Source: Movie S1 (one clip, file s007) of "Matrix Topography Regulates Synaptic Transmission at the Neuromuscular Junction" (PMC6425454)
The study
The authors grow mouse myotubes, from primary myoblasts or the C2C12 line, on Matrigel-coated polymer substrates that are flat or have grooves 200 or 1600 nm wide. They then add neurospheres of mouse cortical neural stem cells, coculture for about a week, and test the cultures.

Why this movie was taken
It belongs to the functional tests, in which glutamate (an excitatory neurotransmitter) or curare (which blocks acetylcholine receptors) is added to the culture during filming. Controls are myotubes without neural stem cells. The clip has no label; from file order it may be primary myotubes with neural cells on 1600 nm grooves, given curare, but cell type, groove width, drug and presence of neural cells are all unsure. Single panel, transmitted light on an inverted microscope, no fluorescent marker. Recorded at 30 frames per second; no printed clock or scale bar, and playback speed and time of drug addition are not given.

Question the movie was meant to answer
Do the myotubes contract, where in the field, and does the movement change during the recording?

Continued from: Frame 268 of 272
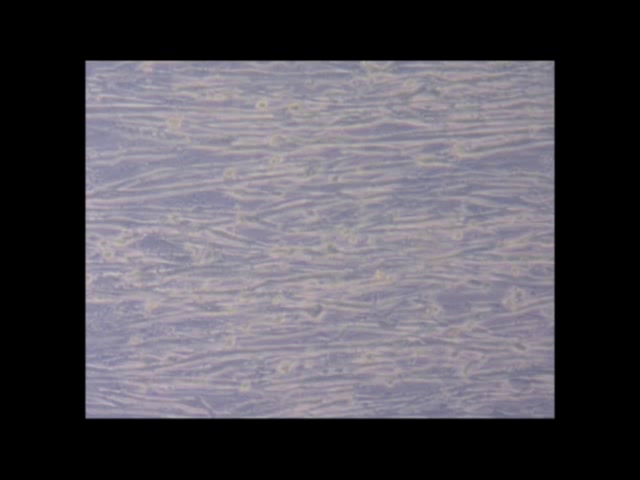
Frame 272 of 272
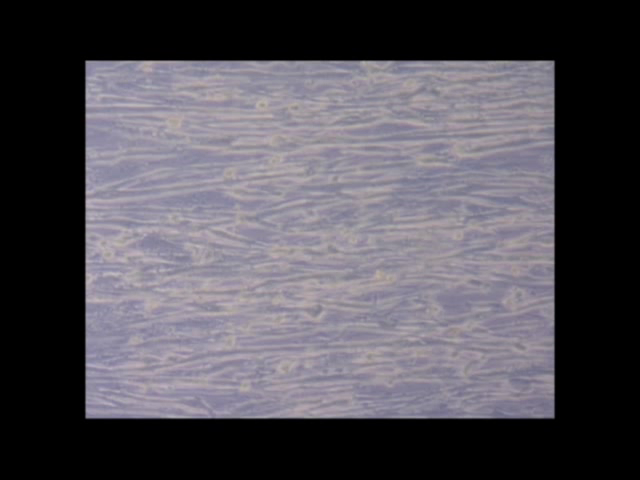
The myotubes end the clip still in their shortened arrangement, with no movement over these last four frames (about 0.13 s at real-time playback). Around the cell-poor gap, the paired round cells and the rough-edged group keep their distance, and the forked myotubes above hold their branch angle and their attached round cell. Contours only gain a little contrast in place, which is image refresh.

Over about 9 s, the movie therefore shows one contraction-like movement that involved most of the field, then about 5.5 s in which about nine-tenths of the displacement was kept. The pocket remains angular and the large round cell remains drawn toward the middle. The long, aligned myotubes neither ball up nor detach, so sustained contraction or small slips at the adhesions are more likely than gross damage.

If curare was added, this clip does not show it stopping anything, because the sheet was still beforehand. Testing block would need steady twitching before a known time of addition, and its loss afterwards. If another agent such as glutamate was added instead, the timing would suit a response, but the clip does not record the addition.

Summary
Myotubes shorten when myosin pulls on actin after calcium release. In an attached sheet, a shortening segment drags neighbours and stretches passive stretches. Times assume real-time playback.

The aligned myotubes show no resolved movement for about 2.5 s (frames 1–75). Pale strips then cross the sheet for about 0.2 s (frames 76–81). As they clear (frames 82–88), the side with the large round cell and rough-edged cluster is pulled outward along the fibre axis, as if muscle beyond the field were shortening. From frame 88 that side reverses and is drawn toward the middle, while upper myotubes move the opposite way and the small pocket turns from oval to angular. The paired-cell side follows last, by frame 106. The course takes about 0.8 s. One small round cell is dragged by roughly two-thirds of its width.

The displacement is then held. More than four-fifths of it remains at every point checked to frame 272, about 5.5 s later, through a milder light change at about 7.5 s. No second movement and no rhythm appear.

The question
Yes, probably: the myotubes contract once, across most of the field, converging on the central and lower sheet. Movement does change during the recording: still (frames 1–75), one movement (82–106), then held still (after 106). Motion is almost entirely along the fibre axis, with opposite directions on the two sides and differences between neighbouring bundles. This argues against a sliding dish, a focus change or a magnification change. The video refreshes positions only about every 0.2 s, which hides the true speed and could hide weak twitches. Because there was no twitching before the light change, the clip cannot show curare block, and it cannot show nerve control. In an established spinal cord–muscle coculture, glutamate raised the rate of ongoing contractions and tubocurarine stopped them (PMC7599749); neither test is possible without a baseline rhythm.

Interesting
1. The contraction does not relax. The cells could be in contracture, with calcium still raised, or have slipped at their adhesions to a new length. I am confident of the lasting displacement, but not of its cause. Another clip of the same paper, with a similarly aligned sheet, also shows long stillness, one converging movement and a partly held shift. Calcium imaging, traction-force measurement and a myosin inhibitor would separate these.

2. Movement starts on one side and reaches the other over most of a second. In cultured rat myotubes, action potentials travel at 150–200 cm/s (PMC5095645), so electrical conduction along a fibre is far too fast to explain this. A drug front, disturbed liquid or one myotube tugging the next would fit. Confidence is moderate for the order, low for the cause. Fast calcium imaging with dye-marked drug addition would test it.

3. The first pull is seen as the stronger light change clears, within about 0.2–0.4 s of its start, while the milder change brings none. Liquid addition could trigger contraction mechanically or chemically, but coincidence or an edit in the film is possible, and the already shortened sheet may have had little left to give the second time. Confidence is low. Logged additions of drug versus plain medium, with blocked stretch-activated channels or acetylcholine receptors, would test it.

